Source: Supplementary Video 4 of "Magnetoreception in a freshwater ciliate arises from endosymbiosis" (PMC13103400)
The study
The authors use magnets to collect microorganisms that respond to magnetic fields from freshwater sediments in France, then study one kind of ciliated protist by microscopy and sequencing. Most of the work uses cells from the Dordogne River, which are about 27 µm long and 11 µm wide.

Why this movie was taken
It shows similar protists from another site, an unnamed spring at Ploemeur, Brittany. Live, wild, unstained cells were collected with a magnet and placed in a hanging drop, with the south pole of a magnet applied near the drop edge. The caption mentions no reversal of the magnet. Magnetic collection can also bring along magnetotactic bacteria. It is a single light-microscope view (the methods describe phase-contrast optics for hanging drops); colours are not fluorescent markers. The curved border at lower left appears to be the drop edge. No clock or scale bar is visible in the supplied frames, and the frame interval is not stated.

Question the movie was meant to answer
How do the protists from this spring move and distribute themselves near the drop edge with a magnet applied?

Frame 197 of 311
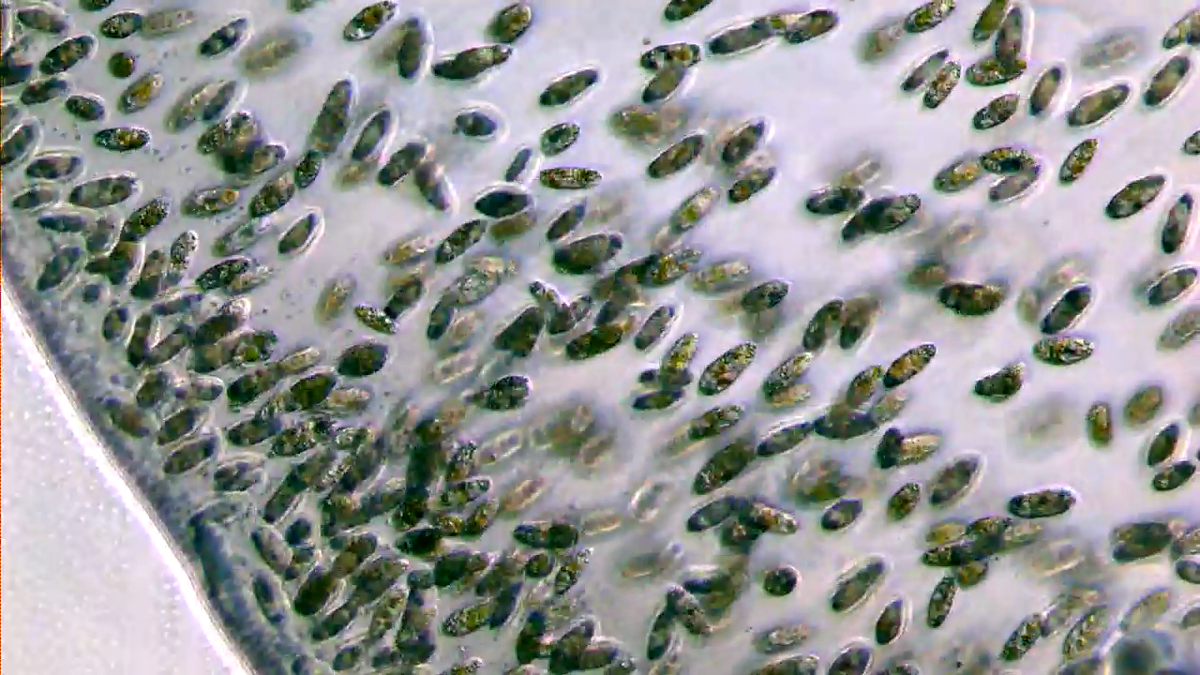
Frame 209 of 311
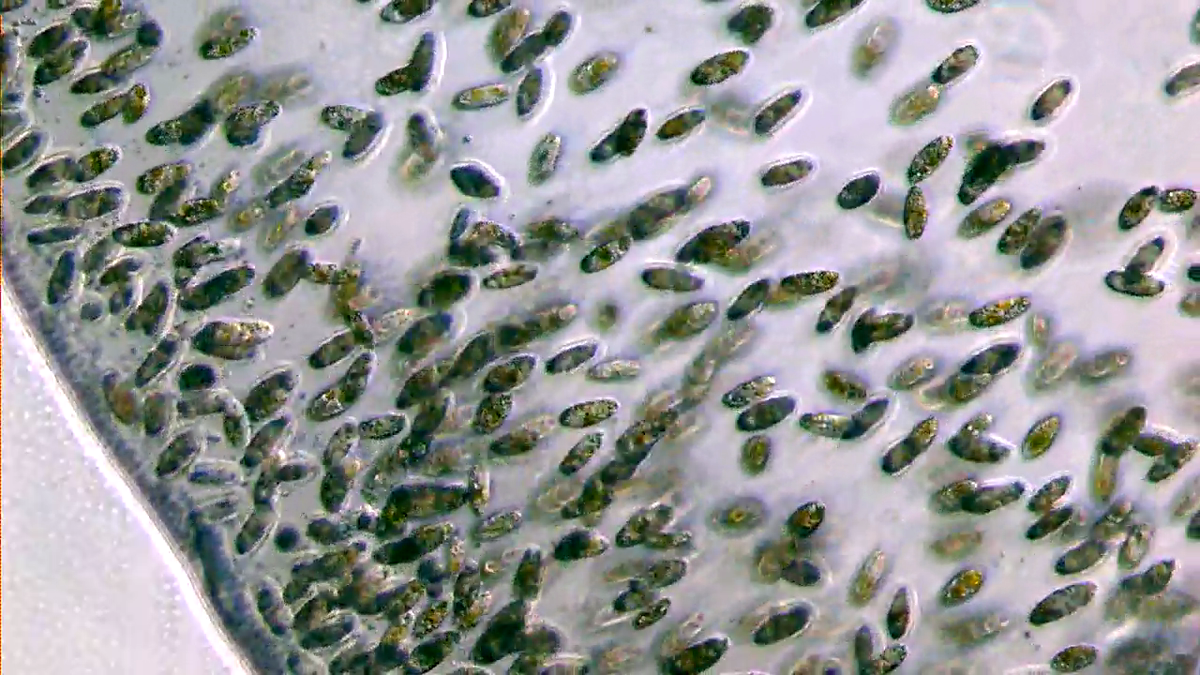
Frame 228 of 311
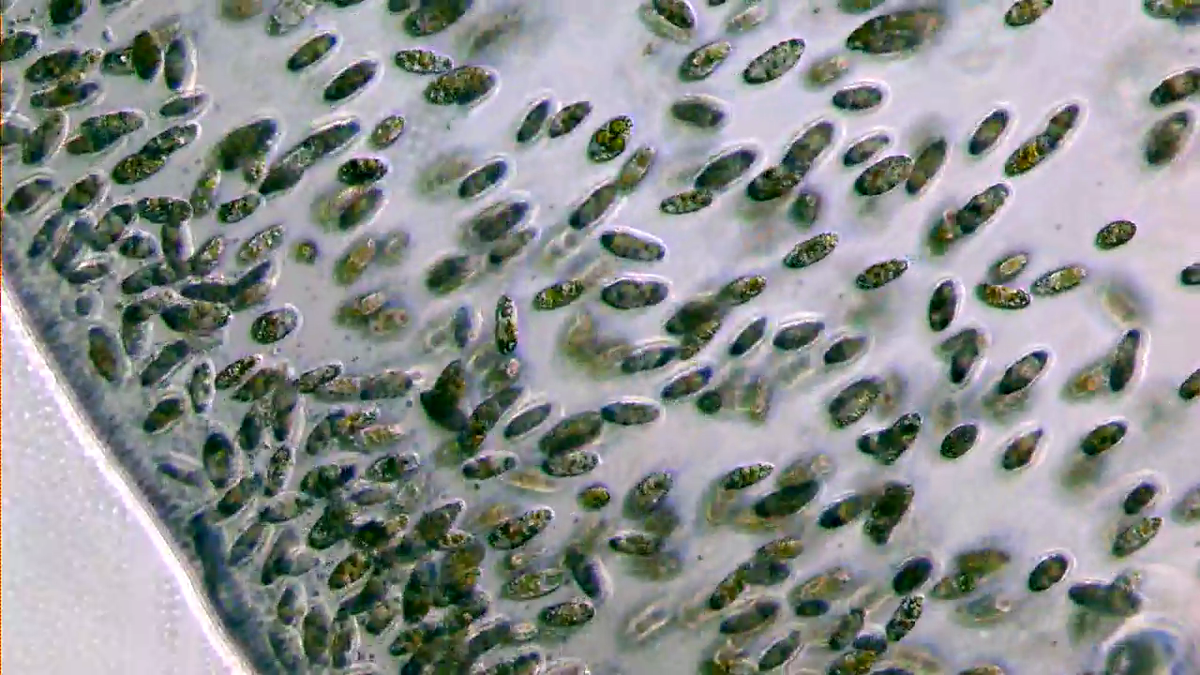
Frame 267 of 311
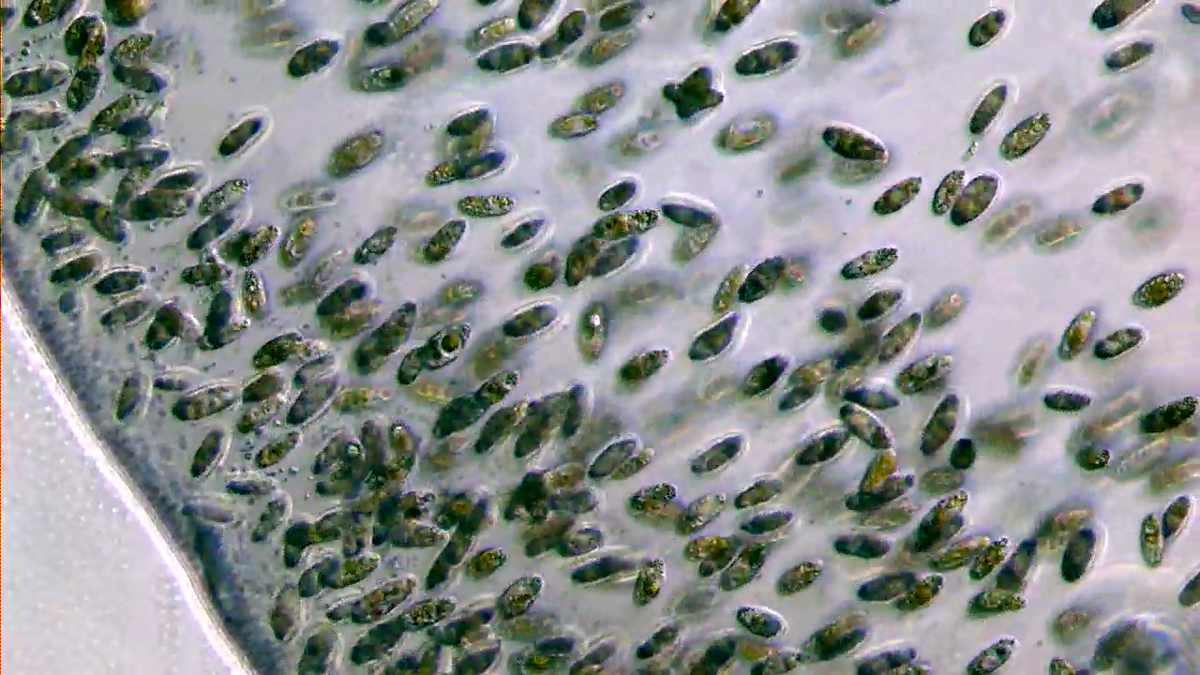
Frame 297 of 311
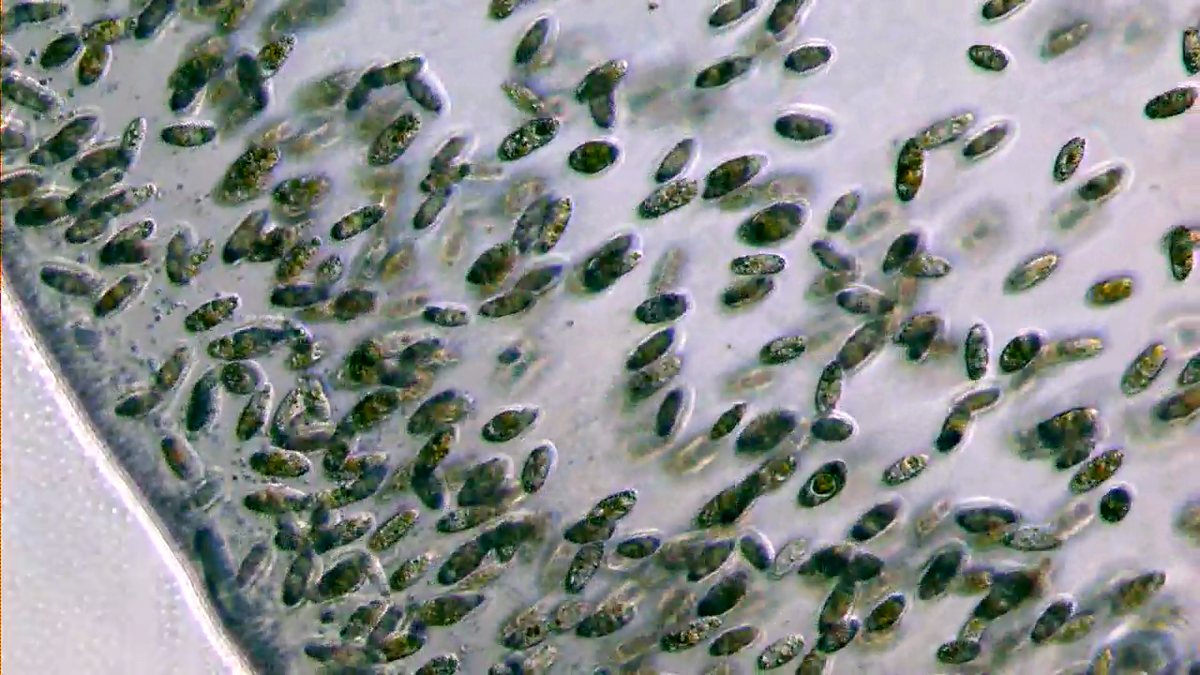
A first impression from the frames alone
One cell backs out along its own axis instead of making a U-turn. The cell creeps edgeward, stops for about two frames and leaves inward almost three times as fast, while its long axis barely turns. The legend already reports run-and-reverse swimming, so the reversal itself is not new; the brief stop, the unequal speeds and the absence of a visible obstacle are the unexplained parts. Ciliates can reverse their ciliary beat after a stimulus, but the stimulus here is unknown: oxygen, contact at another depth or spontaneous switching could all do it. If a field holds the body axis, reversal would retrace the same line.

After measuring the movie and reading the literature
One magnetic ciliate backs out without turning
One magnet-guided ciliate swimming slowly toward the drop edge passed an oncoming cell, paused for about two frames and swam back along its own axis nearly three times faster without turning round.

What cannot be tested comes first. Cilia, the anterior end, oxygen, depth, the frame interval and a field-off control are all missing, so mechanism and trigger remain inference. This is one reversal in one cell.

That reversal is real. A ciliate about 850 px behind the drop edge creeps edgeward at 5-7 px/frame, nearly stops for two frames (248-249), then leaves inward, reaching 18-21 px/frame by 253-255. Smoothed peak axial speeds are 6.4 and 16.4 px/frame. The cell can be followed by eye without exchange from about frame 241 to 257. Its fitted axis stays within 18-31 degrees in frames 243-254. Close to the stop its image matches later frames better unrotated (0.95-0.96) than turned by 180 degrees (0.78), and sharpness does not dip; four pairs further apart barely discriminate. A nearby speck drifts slowly edgeward, which argues against advection inward.

The claim of no visible obstacle fails. An in-focus neighbour swims inward and appears to touch or overlap the cell's edge-side end at 244-246, clearing the zone ahead by 247, just before the stop. Yet this is weak evidence for a trigger: a dark body comes ahead of the cell in 40 of 80 edgeward tracks, typically only seven frames long.

The speed difference is partly general to this movie. In the open zone, 50 inward tracks have median 10.9 px/frame and 42 edgeward tracks 6.3, ratio 1.75 (1.50-2.02). This cell's edgeward run is ordinary and its inward run is in the fast tail. Evidence against generality: the four linked edge-to-inward reversals have ratios of about 0.8, 1.2, 1.6 and 2.6 (this cell); the contaminated template sample has median 0.88; Supplementary Video 1 shows no asymmetry, and no reversal in another movie was verified.

The source paper reports that these ciliates move back and forth at the drop edge with the field unchanged, and calls it ping-pong motion. The searches found no speeds or reversal details; Fig. 1 and Supplementary Fig. 6 show no motility. Multicellular magnetotactic prokaryotes do the same with a fast jump and slow return, 26.6 and 7.6 um/s. Paramecium stops and backs up after contact, sometimes with a delay.

Commitment: axial ping-pong reversal about 85% likely; contact as its trigger about 30%. What is left as new is a single measured example and a movie-level speed asymmetry: an ordinary example of a known behaviour.

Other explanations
1. Neighbour contact set the timing: about 0.3. For: encounter at 244-246, stop at 248-249; Paramecium reverses on contact at once or after about 150 ms. Against: the new base-rate test shows a dark body ahead in 40 of 80 edgeward tracks (fraction >0.3) or 52 of 80 (>0.2), median 7 frames long, so an encounter before any event is commonplace here; depth and frame interval unknown; one case. 2. Spontaneous or oxygen-driven switching, with the encounter a coincidence: about 0.55; oxygen was not measured. 3. Push or entrainment by the passing cell: may explain the sideways shift at 248-250, not acceleration to 18-21 px/frame afterwards; under 0.1. 4. Exchange of two cells: not seen in frame-by-frame view, under 0.03. 5. U-turn through depth: opposed by steady axis, sharpness and short-interval matching, though long-interval matching is weak; about 0.05. 6. Background flow: opposed by the speck; under 0.05.

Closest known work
PMC11480751 (opened, passages) is nearest: multicellular magnetotactic prokaryotes shuttle along field lines by abrupt reversal, modelled parallel or antiparallel to their orientation, with a jump faster than the return (26.6 v 7.6 um/s). Different organism, attributed to magneto-aerotaxis. PMC13103400 (source, opened): same ciliate type, ping-pong motion, not measured in the passages found. PMC10206458 (opened, passages): Paramecium stops and backs up on contact, at once or after about 150 ms, but then reorients, and without a magnetic field. PMC4052044 (abstract only): Paramecium backing in a capillary. Left as new: only a measured single reversal and a movie-level inward/edgeward speed asymmetry in this ciliate.

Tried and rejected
First segmentation merged neighbours; replaced. Linked tracks break at overlaps: 12 reversals, 4 of them edge-to-inward. Template tracking gave 49 events; visual audit of nine edge-to-inward ones showed swaps or overlaps in several (for example frames 215, 251, 263), so its ratios (median 0.88, against the claim) are reported but not relied on. 'No obstacle' rejected. My earlier near-even weight on contact was lowered after the base-rate test. A reversal rate with and without contact cannot be measured reliably: too few clean reversals and no depth. Field-off, oxygen and cilia tests cannot be run on this material.

